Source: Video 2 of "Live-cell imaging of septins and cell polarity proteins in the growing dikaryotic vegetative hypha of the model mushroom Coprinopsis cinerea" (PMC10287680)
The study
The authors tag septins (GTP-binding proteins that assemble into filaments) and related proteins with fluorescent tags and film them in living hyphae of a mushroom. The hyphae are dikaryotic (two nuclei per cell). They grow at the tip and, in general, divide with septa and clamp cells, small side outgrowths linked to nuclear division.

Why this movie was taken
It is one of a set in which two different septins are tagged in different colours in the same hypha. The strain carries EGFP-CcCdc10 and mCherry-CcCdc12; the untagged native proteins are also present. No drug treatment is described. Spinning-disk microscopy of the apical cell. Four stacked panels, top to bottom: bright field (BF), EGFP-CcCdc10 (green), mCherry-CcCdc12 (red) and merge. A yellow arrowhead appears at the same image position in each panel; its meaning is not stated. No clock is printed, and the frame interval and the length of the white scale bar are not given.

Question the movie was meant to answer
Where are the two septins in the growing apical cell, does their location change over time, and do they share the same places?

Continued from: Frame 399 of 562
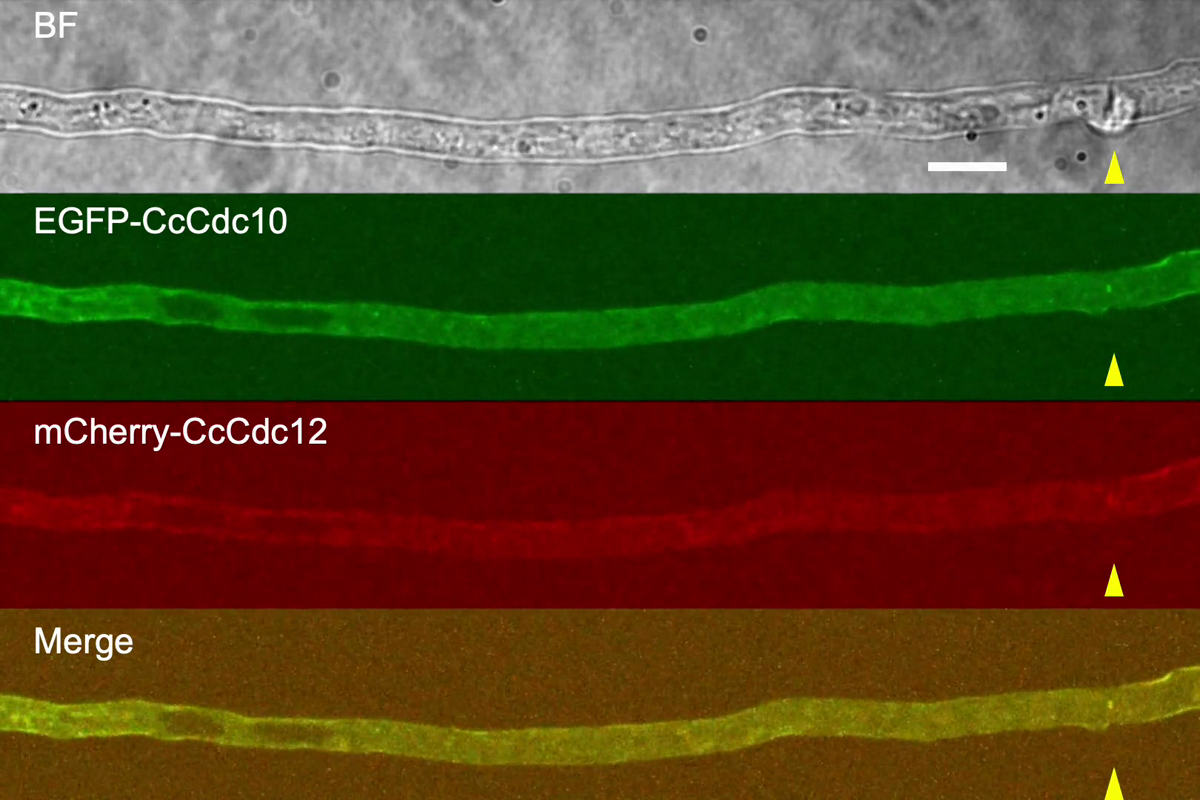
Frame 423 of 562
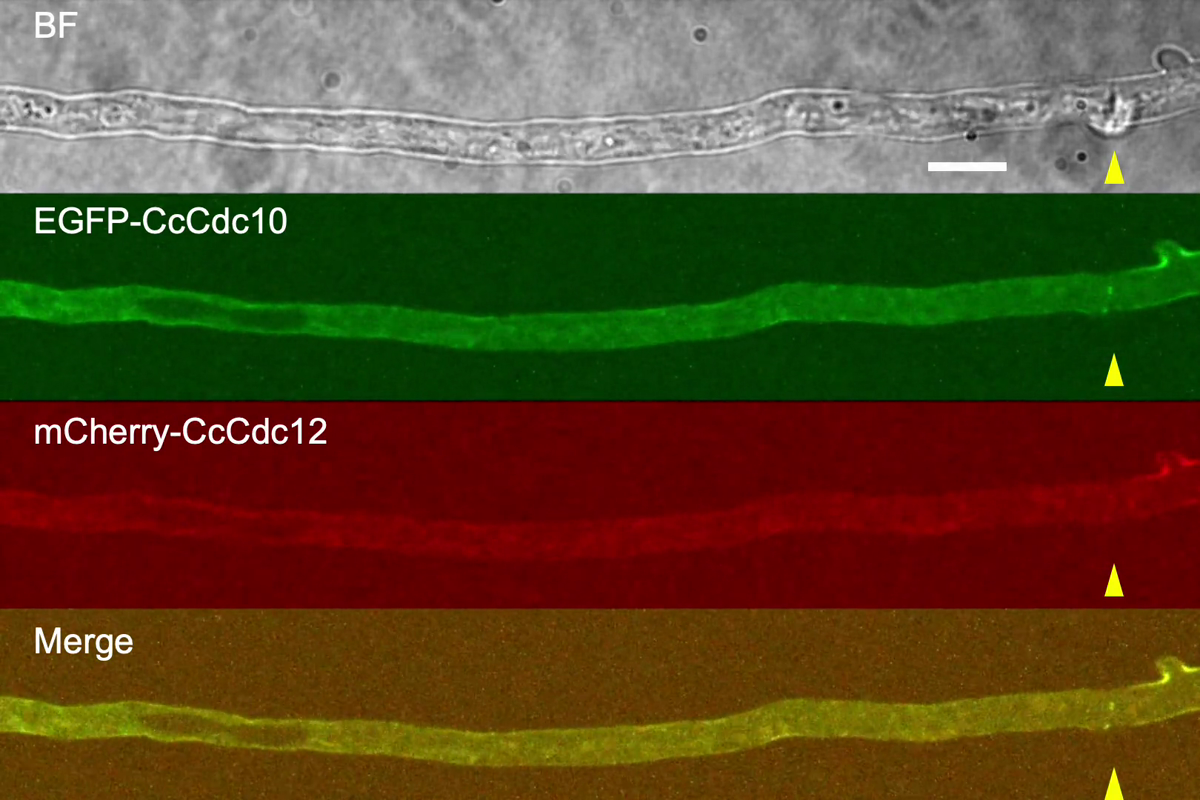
The cell behind the new septum is starting its own site of polarised growth. A small bump on its flank, roughly three-quarters of a scale-bar length behind the septum and on the side opposite the bulb, grows into a rounded lobe that leans tip-ward. It rises exactly where cortical septin had been accumulating. EGFP-CcCdc10, and more weakly mCherry-CcCdc12, brighten further and concentrate along the neck and concave edge facing the septum. This repeats the septin marking at the base of the first bulb, so both septins probably recognise or help stabilise curved outgrowth necks; in other filamentous fungi septins also sit at branch bases (PMC12173370). Because septin was there while the flank was still nearly flat, curvature alone cannot have recruited it. A side branch is likeliest: a peg meeting the clamp should form beside it, and no new division is evident here. The lobe is partly cut off, so its identity remains open.

At the septum, a faint central speck persists, with a weaker one beside the clamp base, suggesting slow turnover or a small retained pool.

The two probable nuclei slow sharply, shifting only about a fifth of a scale-bar length, and now lie close together. They may be near a set position, but the tip is out of view.

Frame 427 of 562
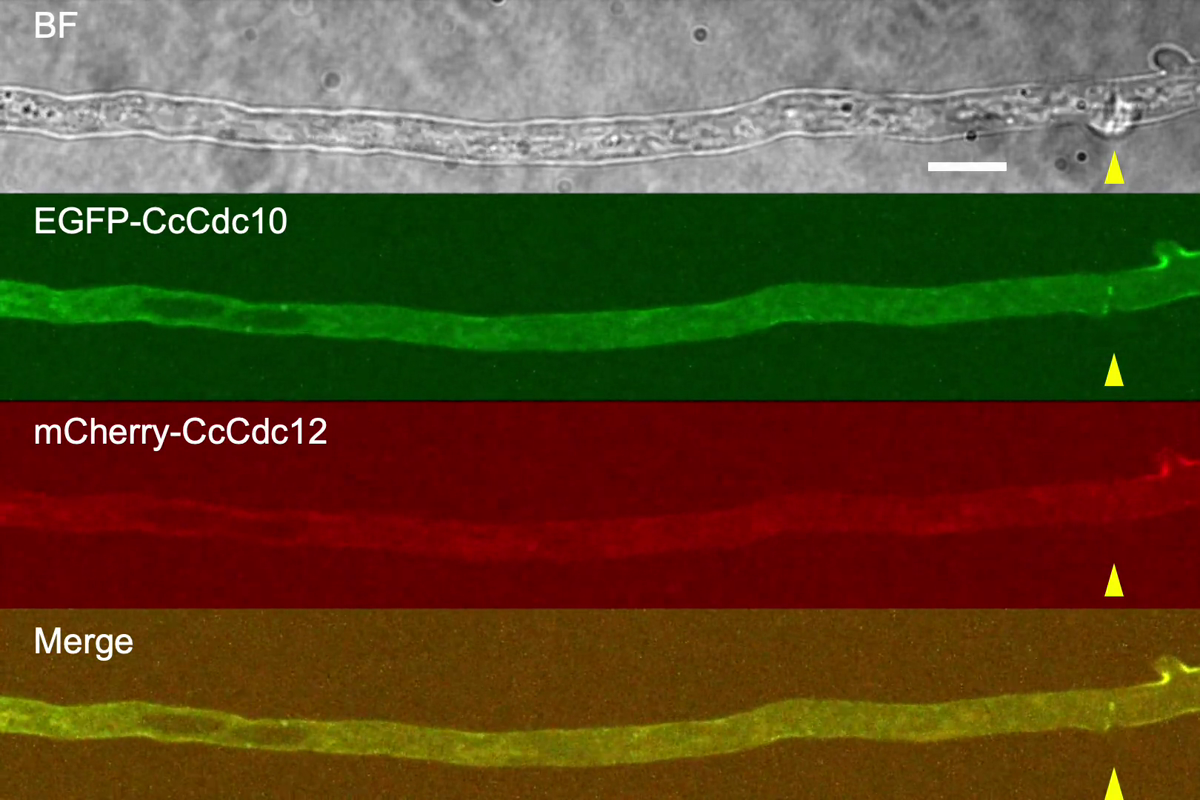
The hypha is largely holding its arrangement over this short interval, less than a minute of real time. The two probable nuclei stay close together with no clear net advance, and both septins remain excluded from them. That supports the earlier slowdown and fits a pair held near a set position, although so brief a pause cannot show that they are anchored. One or two small EGFP-CcCdc10 puncta appear at the cortex around the rear nucleus, probably short-lived assemblies.

At the septum, EGFP-CcCdc10 persists as one faint speck at the centre, where a pore would lie, and a second, weaker one beside the clamp base on the flank, with little mCherry-CcCdc12 visible. The pore itself is not resolved. On the lobe behind the septum, both septins stay concentrated at the concave neck without measurable outgrowth, so this assembly is more stable than the shifting streaks seen earlier. The one-frame loss of all mCherry-CcCdc12 signal, with full recovery in the next, is almost certainly a missed exposure rather than septin disassembly.

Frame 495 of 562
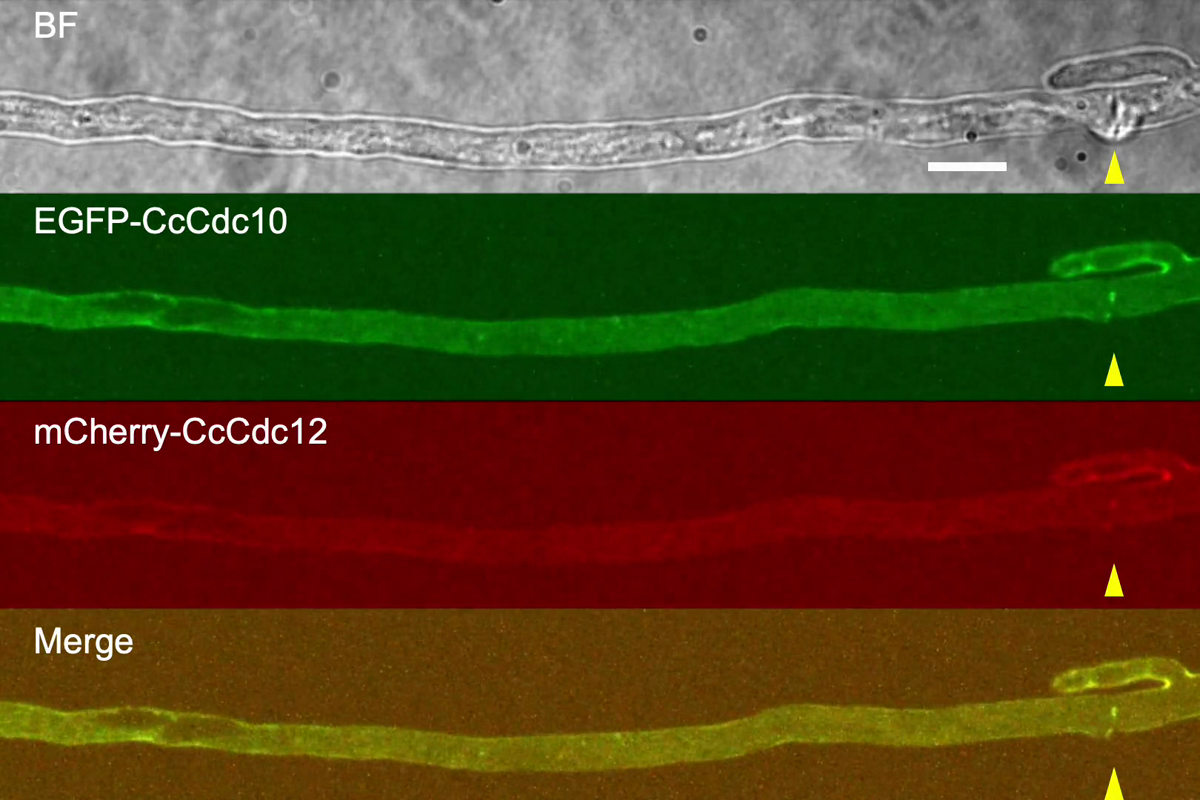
The cell behind the septum has built its lobe into a true side branch. The branch extends steadily tip-ward by about 1.3 scale-bar lengths, past the septum and alongside the parent hypha, at a little over half the main tip's earlier rate. This sustained growth argues against a clamp peg and implies its own vesicle supply. EGFP-CcCdc10 and mCherry-CcCdc12 line the new cortex, but their brightest band stays fixed at the concave neck while the tip moves away. They probably assemble stably on that curved membrane, perhaps reinforcing the branch base.

At the septum, septins are coming back. From about frame 435 the central EGFP-CcCdc10 speck brightens until it stands out about twice as strongly over nearby cytoplasm, and mCherry-CcCdc12, though dim overall, rises with it. Against bleaching, this implies new recruitment to the finished cross-wall, possibly around an unresolved pore, rather than a pool merely left behind; a small focus change could contribute.

The two probable nuclei remain paired and septin-free, and shift tip-ward again by roughly three-quarters of a scale-bar length, mostly in the middle of the interval, when the rear one slides up to overlap the leader. The earlier idea of a set position therefore looks wrong; they had only paused or slowed.

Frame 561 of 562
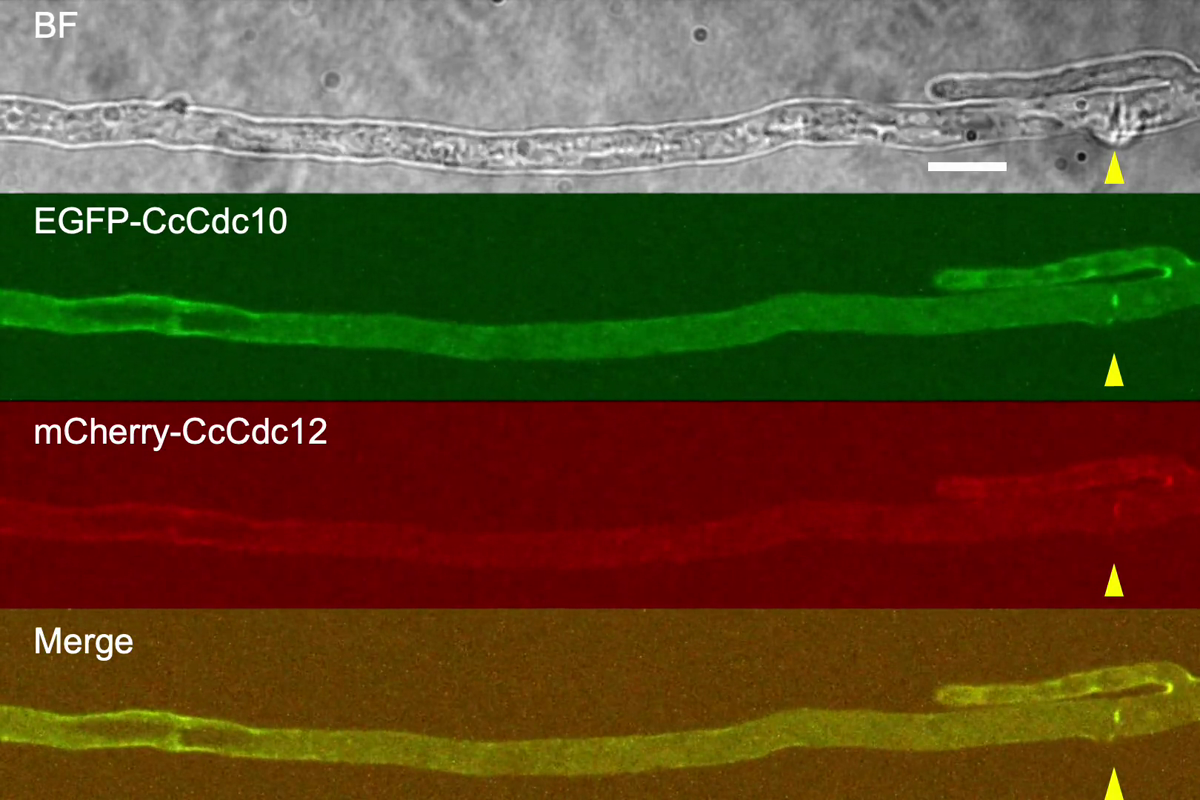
The subapical cell keeps putting growth into its side branch, which extends steadily by about one and a half scale-bar lengths, at a similar or slightly higher rate than before. Both septins still cover the branch tip and flanks, while their brightest band stays at the concave neck. The neck assembly therefore persists as the tip moves away, consistent with recognition of curvature or reinforcement of the base.

At the septum, the central septin speck lengthens into a short bar and gains a little more, so the recovery is levelling off. mCherry-CcCdc12 is now visible there too, and relative to its own dim cytoplasm it stands out about as well as EGFP-CcCdc10, so both septins probably reassemble on the finished cross-wall, perhaps around a pore. A weaker EGFP-CcCdc10 spot persists beside the clamp base, but hook fusion remains unproven.

The two septin-free bodies stay paired without clear net advance, with EGFP-CcCdc10 outlining them and bright between them. Their movement is evidently intermittent. At about 9-12 µm they have regained the length of the bodies that met at the clamp site before the probable mitosis, which fits nuclei that have re-expanded, though only a DNA marker would prove it.

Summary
The apical cell grows by adding wall at its tip, divides, and leaves behind a cell that branches. The opening caption gives one image every 20 s over 1.9 h and a 10 µm bar, so one movie frame is about 13 s. From frame 31 the tip advanced at about 1.1-1.4 µm per minute until it left view at about frame 229, with both septins on the apex, flanks and changing internal streaks. Two septin-free bodies, probably the paired nuclei, gathered where the clamp cell began to bulge (from about frame 130), with septins in a band at its base. Close to frame 198 septins suddenly filled both bodies, probably as the nuclear envelopes opened for mitosis.

About four minutes later, near frame 217, two opposed septin spots appeared, probably a ring seen edge-on; a burst of puncta followed and cleared. The ring began to close at about frame 250, was a bar by frame 331 as a cross-wall formed, and had largely faded by frame 399. From frame 225 two small septin-free bodies, probably daughter nuclei, sped tip-ward, slowed, enlarged and then moved with pauses. Septins accumulated on a flank of the cell behind the septum from about frame 340, and a side branch grew there from about frame 400. From about frame 435 septins brightened again at the cross-wall. Hook fusion and the second clamp septum were never evident.

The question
The movie answers this clearly for location and change, but only partly for sharing. Both septins occupy the tip, cortex and streaks (frames 31–229), the clamp base (131–221), the closing ring (217–331), the branch site and neck (about 340–561) and the finished cross-wall (about 435–561), so their location follows growth and division. They overlap broadly at every major site. The match is not exact: EGFP-CcCdc10 is relatively stronger at the apex and mCherry-CcCdc12 shows streaks better early on. mCherry-CcCdc12 dims by about two-thirds overall and EGFP-CcCdc10 by about half. The late septum therefore looks mainly EGFP-CcCdc10, yet each stands out similarly over its own cytoplasm. Untagged native subunits are present, and overlap at this resolution does not prove co-assembly.

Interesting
1. Septins return to the finished cross-wall (frames 435–561). Relative to nearby cytoplasm EGFP-CcCdc10 roughly doubles, and mCherry-CcCdc12 also rises. They might support a septal pore or wall maturation. I am confident of the EGFP-CcCdc10 gain, though a focus change could add to it, but not of its role. Photobleaching recovery with a pore marker, plus electron microscopy, would test this.

2. Both septins collect on the branch site before the wall visibly bulges (about frames 340–400), and their brightest band then stays at the concave, septum-facing neck while the tip moves away (423–561). Septins may first mark polarity and later recognise curvature or reinforce the base. The order and persistence are clear, but the cause is a guess, and the opposite side of the branch is partly out of view. Polarity markers filmed with septins, hyphae grown in curved microchannels, and septin mutants scored for branch sites and shape could separate these ideas.

3. Septins report the nuclear cycle by exclusion: paired bodies about 11 µm long fill within about a minute, two bodies of 4–5 µm leave about six minutes later, and they regrow to about 9–12 µm. A histone-labelled dikaryon in the same study shows nuclei pairing and dividing at the clamp site, so nuclear identity is very likely, though unlabelled here. Septins at the edges of the late bodies may help space nuclei, or may simply fill squeezed cytoplasm. Histone and envelope markers in this strain would settle identity, and microtubule depolymerisation would test what drives the movement.

